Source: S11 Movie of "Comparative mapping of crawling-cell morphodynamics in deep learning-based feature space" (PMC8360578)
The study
The authors train a neural network on outlines of crawling cells (Dictyostelium, neutrophil-like HL-60, fish keratocytes) to obtain shape scores, and use these to compare real cells with a mathematical model of a migrating cell.

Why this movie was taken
It is one of several test conditions not used in training. Left panel: vegetative (relatively undifferentiated) Dictyostelium lacking racE, a RhoA homologue, on uncoated coverglass. Green is most likely Lifeact-GFP, an F-actin marker (the methods list LifeactGFP/racE- cells). Right panels: two computer simulations, Rank1 (top) and Rank2 (bottom), the model runs whose time-averaged shape scores were closest to the racE- cells. Colours are model variables, not stains: W (blue) is high where the edge is pushed outward; U (green) converts to V (red), which promotes W in local protrusions. Scale bars 10 µm. Real images were taken every 5 s; no clock is printed, and the time between movie frames, including simulation frames, is not stated.

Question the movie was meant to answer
How do the shape and movement of racE- cells change over time, and how do the selected simulations compare?

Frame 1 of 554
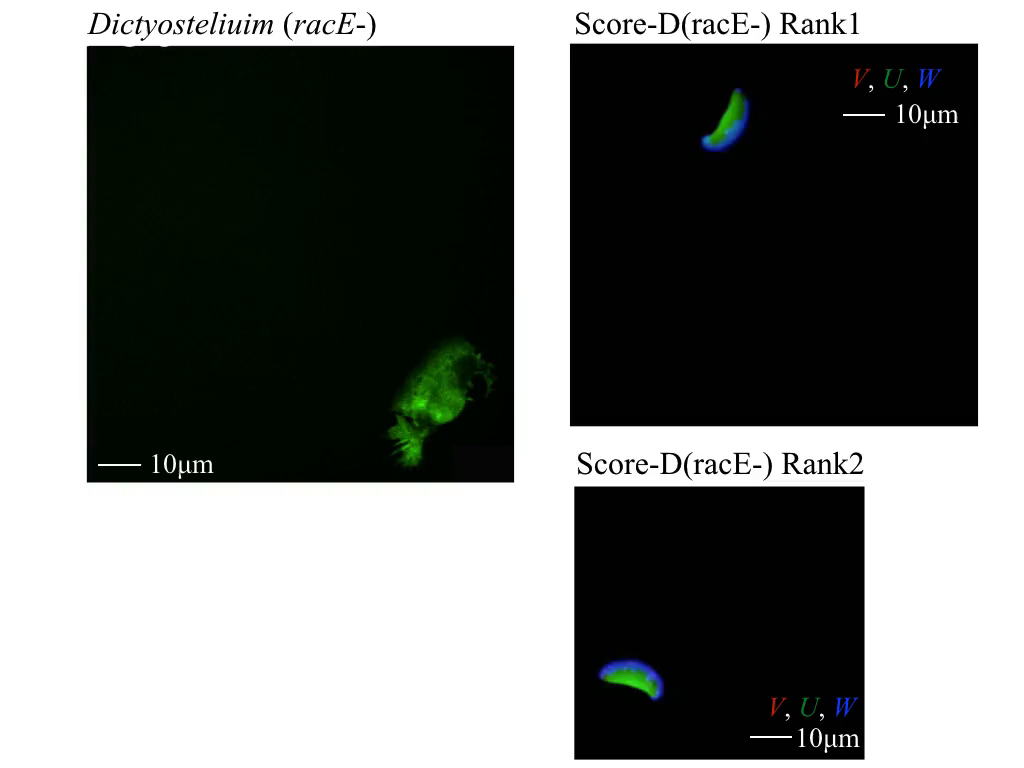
A crawling Dictyostelium cell advances by assembling branched F-actin at its front, while a contractile actomyosin cortex restrains its sides and draws in the rear. RacE, the RhoA-like GTPase missing here, is known from other work to support cortical actin, cortical tension and cytokinesis. The movie therefore asks what shapes and movements a cell adopts with this restraint weakened, and whether a model of edge-pushing polarity reproduces them.

The racE- cell is spread and irregular, about 30 µm long. Lifeact, the probable label, reports F-actin throughout the body, with a few dense patches toward one end. A narrow neck joins that end to a lobe bristling with spikes, and the opposite flank carries a thin, spiky fringe around a dim area. The spikes could be filopodia or retraction fibres left as the edge withdraws, so one frame cannot tell which end leads. The large size may reflect failed cytokinesis, but no nuclei are marked.

Both simulated cells are smaller, smooth crescents already polarised: W lines the convex edge, predicting advance in that direction, while U fills the concave side. V is barely evident, so little conversion of U is under way. They match racE- cells in time-averaged shape score, so resemblance at this instant is not required.

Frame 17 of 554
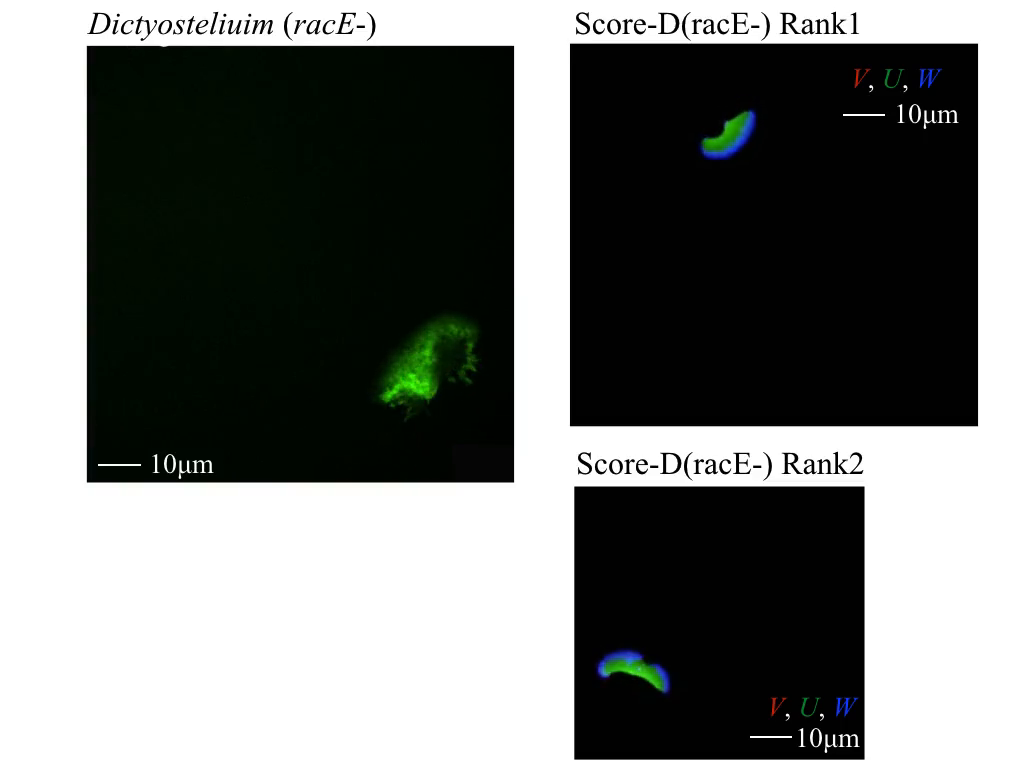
The racE- cell reveals its polarity by pulling in its rear while its smooth opposite edge advances about 5 µm. The spiked lobe thins and collapses toward the body until only wisps remain, so its spikes were most likely retraction fibres on a tail still stuck to the glass. Lifeact brightens in the body beside the vanished lobe, perhaps from F-actin gathering there or the body thickening. This cell can therefore still withdraw a tail without RacE, probably through remaining myosin II contraction, though release of adhesion as the front pulls would look similar. The spiky fringe is also drawn along behind the front, bordering a dim hollow, which leaves the cell broad and roughly crescent-shaped.

Rank1 advances with one unbroken W band as its concave rear indents. In Rank2, W first thins and then splits into two domains; the stretch between them stops keeping pace and becomes a notch, as expected if W drives the edge outward. V remains inconspicuous in both.

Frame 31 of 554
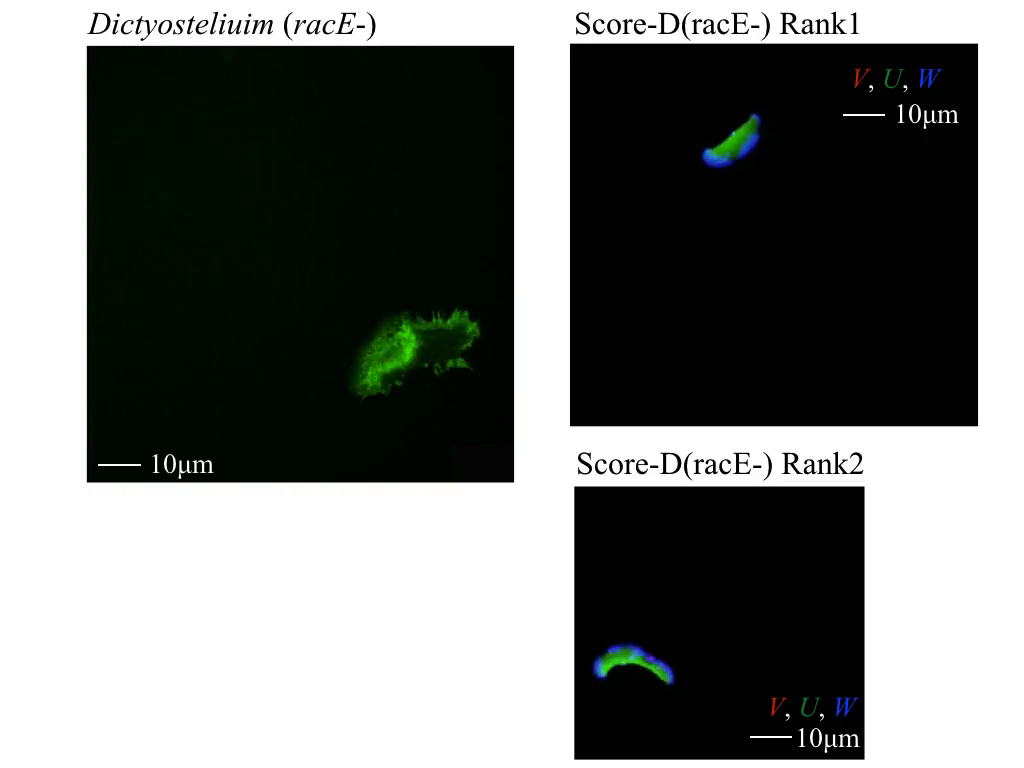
The racE- cell narrows its front and turns, advancing about 6 µm on one side while the neighbouring stretch gives up protruding. That stretch first pushes outward with a smooth edge, then stalls and breaks into spikes as the body moves away, becoming part of a trailing lobe. A smooth front turning spiky on withdrawal supports retraction fibres held by adhesions. The earlier hollow is now framed by F-actin on most sides, so it is probably a thin, actin-poor part of the cell rather than a gap. Lifeact sharpens along the body's border with this lobe, perhaps a contracting cortex or a basal actin wave; without a myosin or PIP3 marker these cannot be separated.

Rank1's W band breaks into separate domains while its deeply indented rear straightens. In Rank2, faint V appears with W near the notch, which shallows as the cell arches further, consistent with V renewing local protrusion there.

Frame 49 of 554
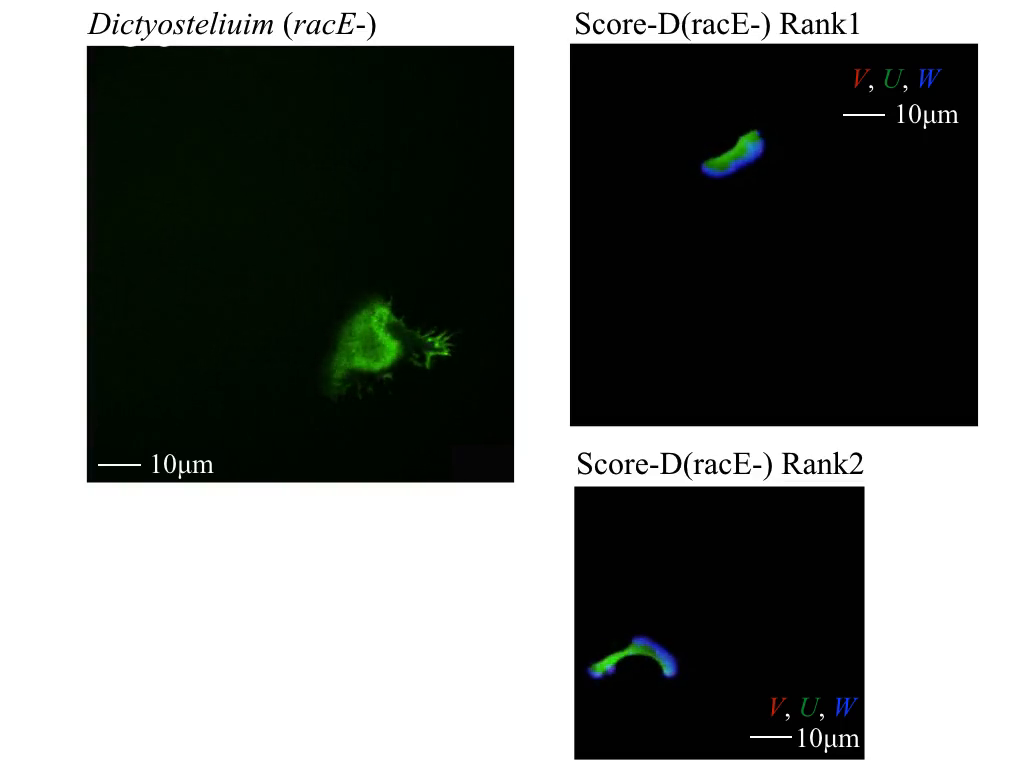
The racE- cell empties and pulls in its trailing lobe while its front keeps the same heading, so front and rear each move about 6–7 µm. The lobe narrows steadily from a broad, dim pouch to a stalk with a tuft of F-actin-rich spikes, and more spikes trail along the body's flank, again fitting retraction fibres still stuck to the glass. As the lobe shrinks, the body broadens into a triangle, perhaps because cytoplasm flows into it. The F-actin border shifts forward with the body instead of sweeping into the lobe, which slightly favours a contractile rear cortex over an actin wave, though without a myosin marker this is not settled.

In Rank1, a small W-tipped end is drawn out on a thin stalk, then loses its W and is pulled back without breaking, so a model cell can also recover a tail. Faint V accompanies the bulge beside it, and the notched W domains merge into one broad front. In Rank2, V fades as W consolidates across one half, which bulges outward, supporting V as the trigger there. The other arm loses W along its outer edge and thins, while small W patches on its inner side suggest it will push the opposite way.

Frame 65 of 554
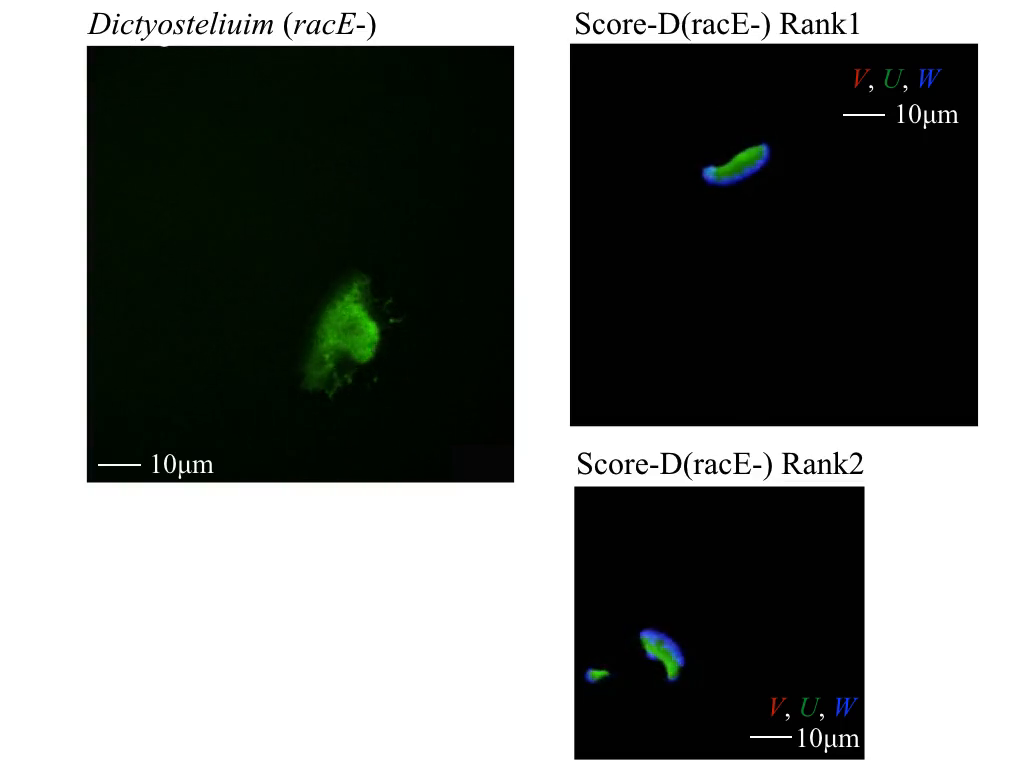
The racE- cell finishes withdrawing its tail and becomes a broad, fan-like cell moving on the same heading. The spiky tuft compacts and is pulled about 10 µm into the body during roughly the first half of the interval, leaving only wisps, while the front advances about 5–6 µm over the whole interval. A tail outpacing the front suggests that contraction or elastic recoil after adhesions let go helps draw it in, rather than front pulling alone. Lifeact along the rear border becomes more diffuse once the tail is gone, as expected if a contractile cortex relaxes, though a fading actin wave would look similar. A new indentation, edged by a spiky fringe, deepens in the trailing flank.

In Rank2, the W-driven ends pull apart and the W-free neck snaps, bearing out the predicted opposing push. The small fragment then shrinks, while W keeps the large one advancing. The real cell has kept its narrow connections intact until the tail was recovered. Rank1 advances steadily as a smooth crescent.

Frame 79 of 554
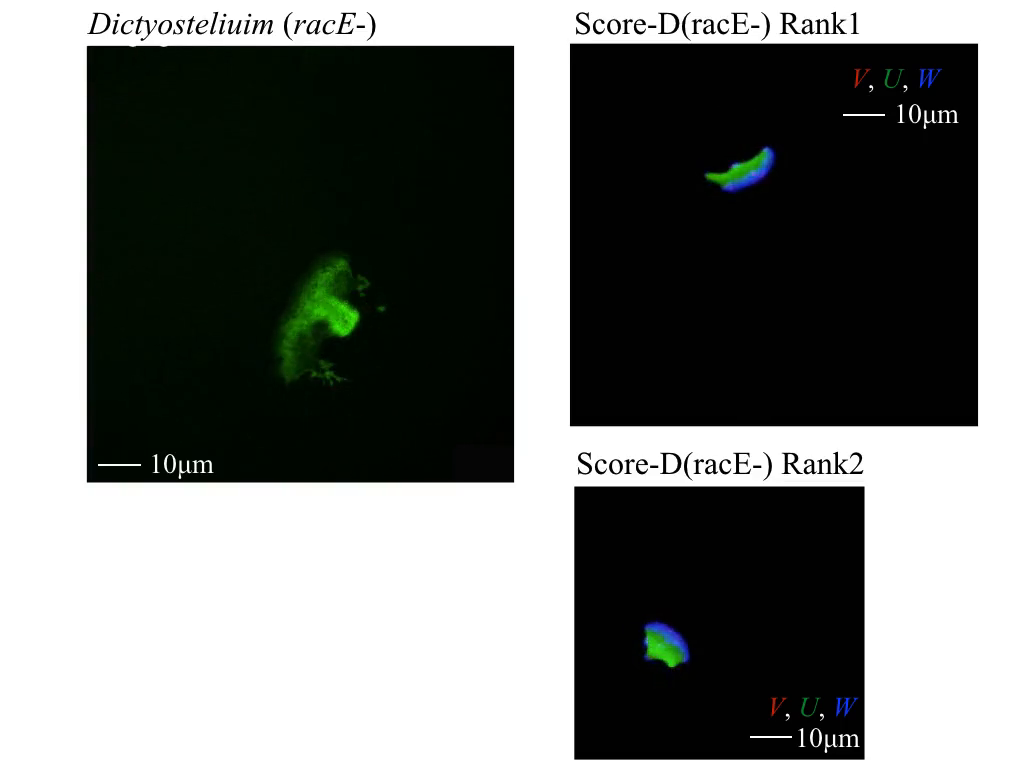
The racE- cell extends one broad front while its trailing body is squeezed into a stub, turning the fan into an arc with a stalk. The smooth front advances about 6 µm and the stub's tip about 5 µm, so front and rear again nearly keep pace. The flank indentation deepens into a wide bay and a shallower one forms on the stub's other side, each bordered by spiky strands that fit retraction fibres. Lifeact sharpens along the stub's rim as it narrows, which suggests renewed cortical contraction, though cytoplasm crowded into a thicker stub would also brighten. Its return after the tail had gone means that pulling in that tail cannot be its only cause.

Rank1 loses W from one end, which tapers, while W persists along the rest of the convex edge. Rank2's isolated fragment vanishes; the survivor widens into a compact fan led by W. The modelled area stays near 90 µm² before, during and after the fragment's loss, as expected if the model constrains the total, so the survivor probably grows at the fragment's expense, an exchange that separated real cells could not make.

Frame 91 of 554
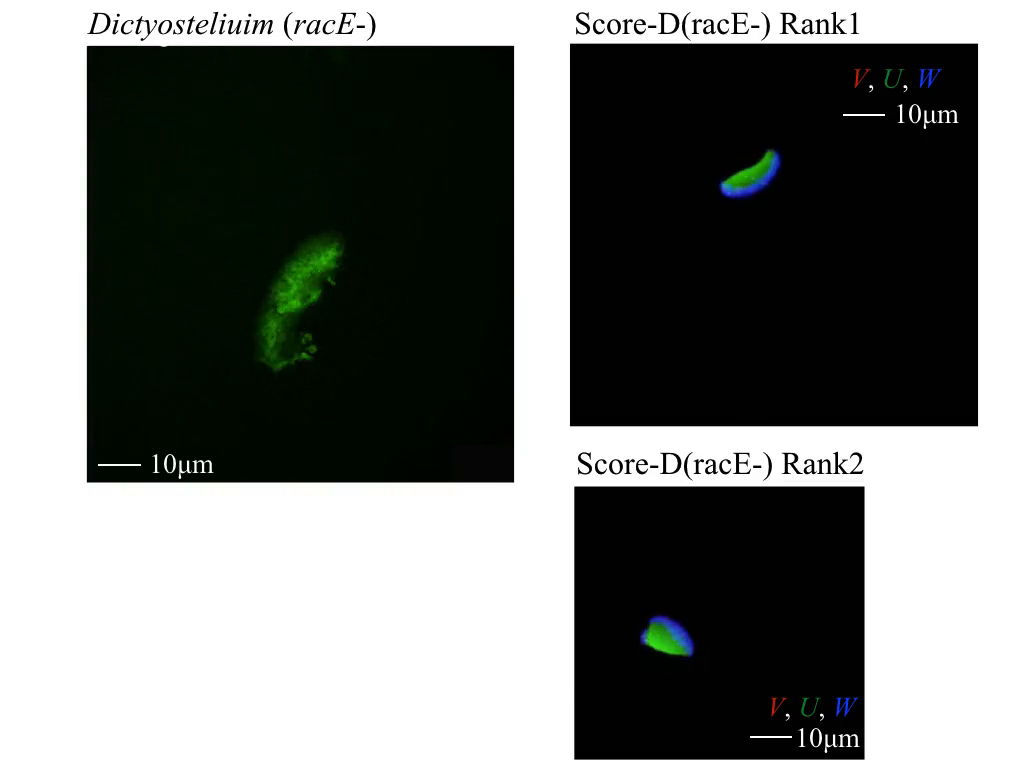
The racE- cell draws its stub into the body and becomes a crescent about 35 µm long, lying across its direction of travel. The stub's tip travels about 10 µm while the front advances about 6 µm, so the rear again outpaces the front, as expected if contraction or elastic recoil helps pull it in. Lifeact stays sharp along the stub's rim as it shortens, then fades as the stub merges with the body. This repeats the earlier tail's pattern and links the bright rim to rear withdrawal, though loss of a thick region would also dim it. F-actin becomes more even and mottled along the arc, perhaps as stub contents spread sideways. Outlying strands shorten and follow the cell, so they are probably still tethered to it.

Rank1 regains W around its tapered end, which rounds up into a crescent resembling the real cell. Rank2's notched rear smooths as its W-lined front lengthens, with a little W at one end. V shows only as faint, brief flecks along Rank2's W-lined front and not where its rear smooths, so these changes proceed without an obvious new V burst.

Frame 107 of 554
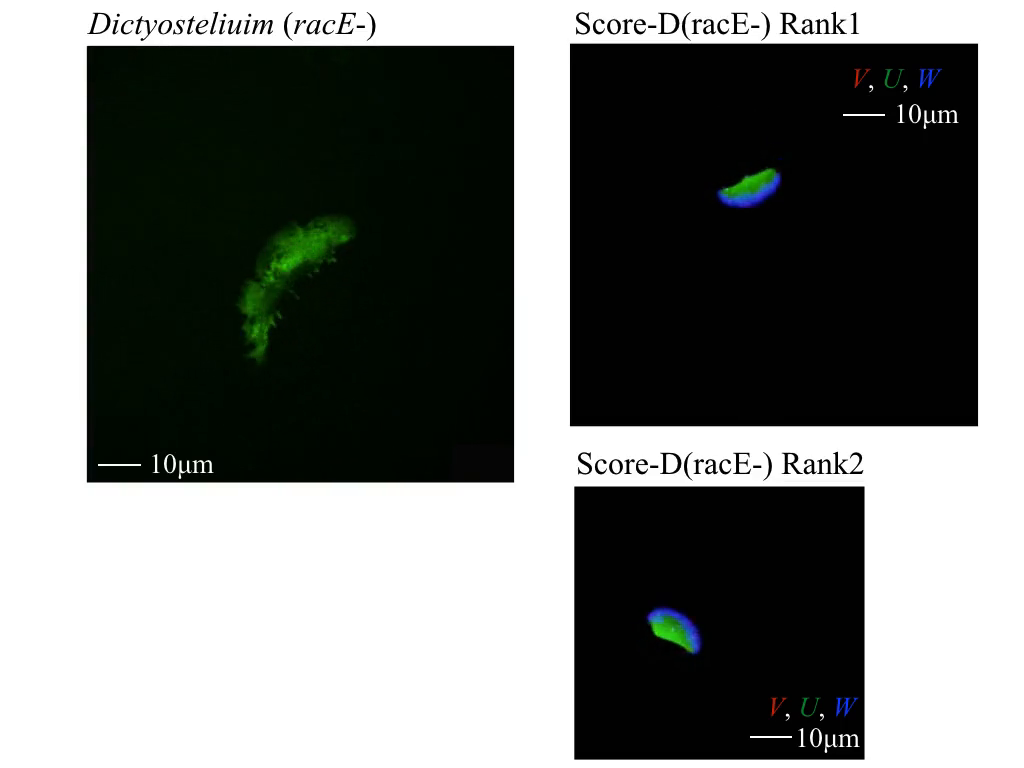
The racE- cell stretches along its crescent to about 40 µm as its single broad front begins to divide. The upper arm still extends a smooth, dim-edged margin about 4–5 µm, whereas the crescent's middle lags and thins, opening a shallow notch between the arms. The lower arm also moves forward at first, then narrows to a point with spikes even along its formerly leading side. As that edge loses its smooth outline, its protrusion is probably giving way to withdrawal, like the stretch that earlier became a trailing lobe. Competition between the arms for actin regulators could produce this, as could tension from the upper arm's pull; F-actin alone cannot distinguish them. The last outlying strand follows slowly, then is quickly drawn in, fitting sudden release of a tether.

Rank1 swings its tapered end forward as W lines the convex edge, leaving a small peak on its rear. Rank2 loses the W patch at one end and becomes a smoother crescent. Both keep continuous W fronts, unlike the notching real cell, and V remains inconspicuous.

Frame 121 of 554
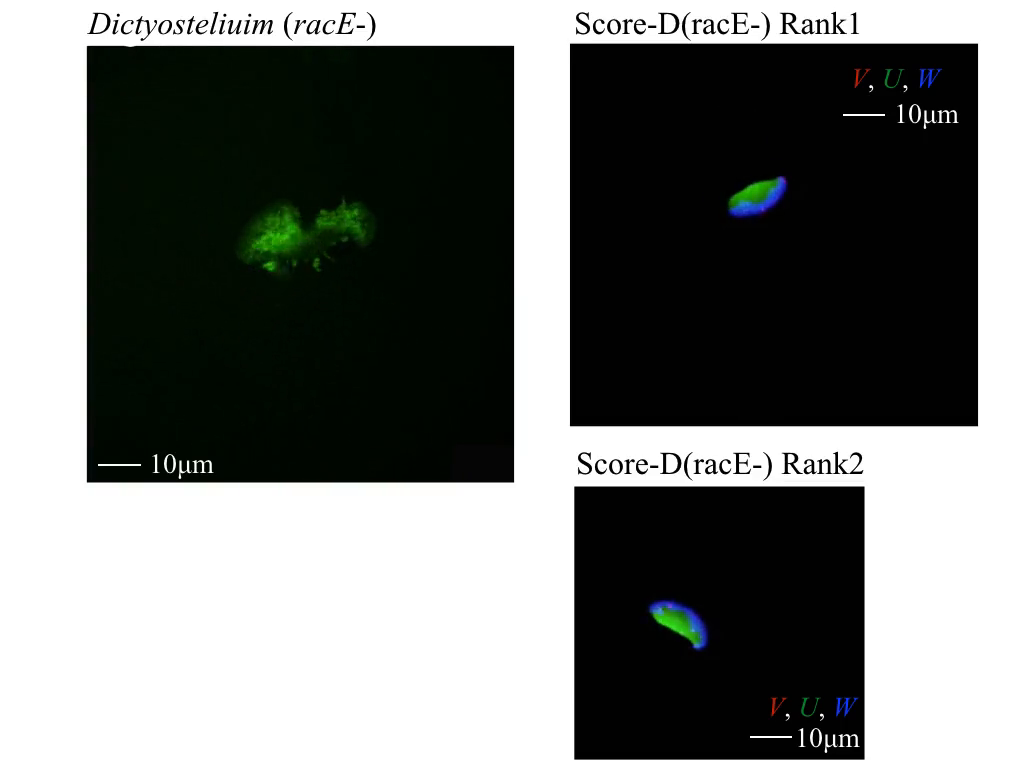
The racE- cell gives up its lower arm and splits its remaining front into two fronts that head apart. The arm's tip barely moves at first, then is drawn in more than 20 µm, nearly half of that in the last short step. This acceleration fits recoil or contraction once the last adhesions release, while Lifeact brightens in its crumpling spikes. A new notch cuts into the formerly smooth edge of the upper arm, where protrusion has stopped, and deepens to leave a dim bridge. The lobes on either side extend smooth, dim margins 4–5 µm in opposite directions. The lasting division therefore lies within the upper arm, not between the two arms as I last suggested. Opposed traction probably thins the bridge, and weak cortical tension without RacE may let both fronts coexist. The cell could still tear or let one lobe win.

Rank1 smooths its rear peak behind a continuous W front. Rank2's W wraps its lower end, which begins to curl, but neither simulation divides its front.

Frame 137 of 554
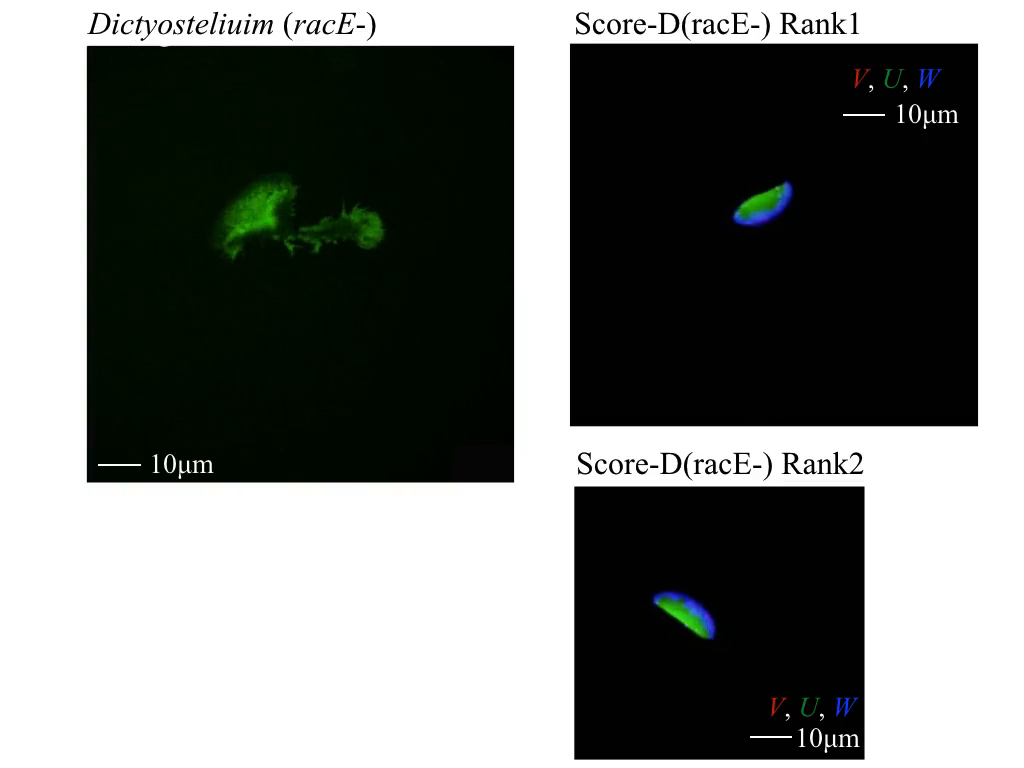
The racE- cell is pulling itself in two, as its fronts travel apart and draw the bridge into a barely detectable strand. The larger lobe advances about 5–6 µm and spreads into a fan with a smooth, dim leading margin. The smaller lobe advances only about 2–3 µm, rounding at its tip while its rear stretches into a spiky tail pointing back toward its partner. The bridge thins steadily rather than snapping back, as expected if traction from opposed fronts stretches it. This resembles traction-mediated cytofission, known in other Dictyostelium cells, but a thread too poor in F-actin for Lifeact to reveal could still join the lobes. Without marked nuclei, the smaller one could be a daughter cell or an anucleate fragment. Its sharpening F-actin rim may reflect cortical contraction.

This near-separation weakens my earlier contrast with Rank2, whose neck snapped between opposed W-driven ends. Rank2 now loses its curl as W settles along the convex edge, and Rank1 glides on as a crescent.

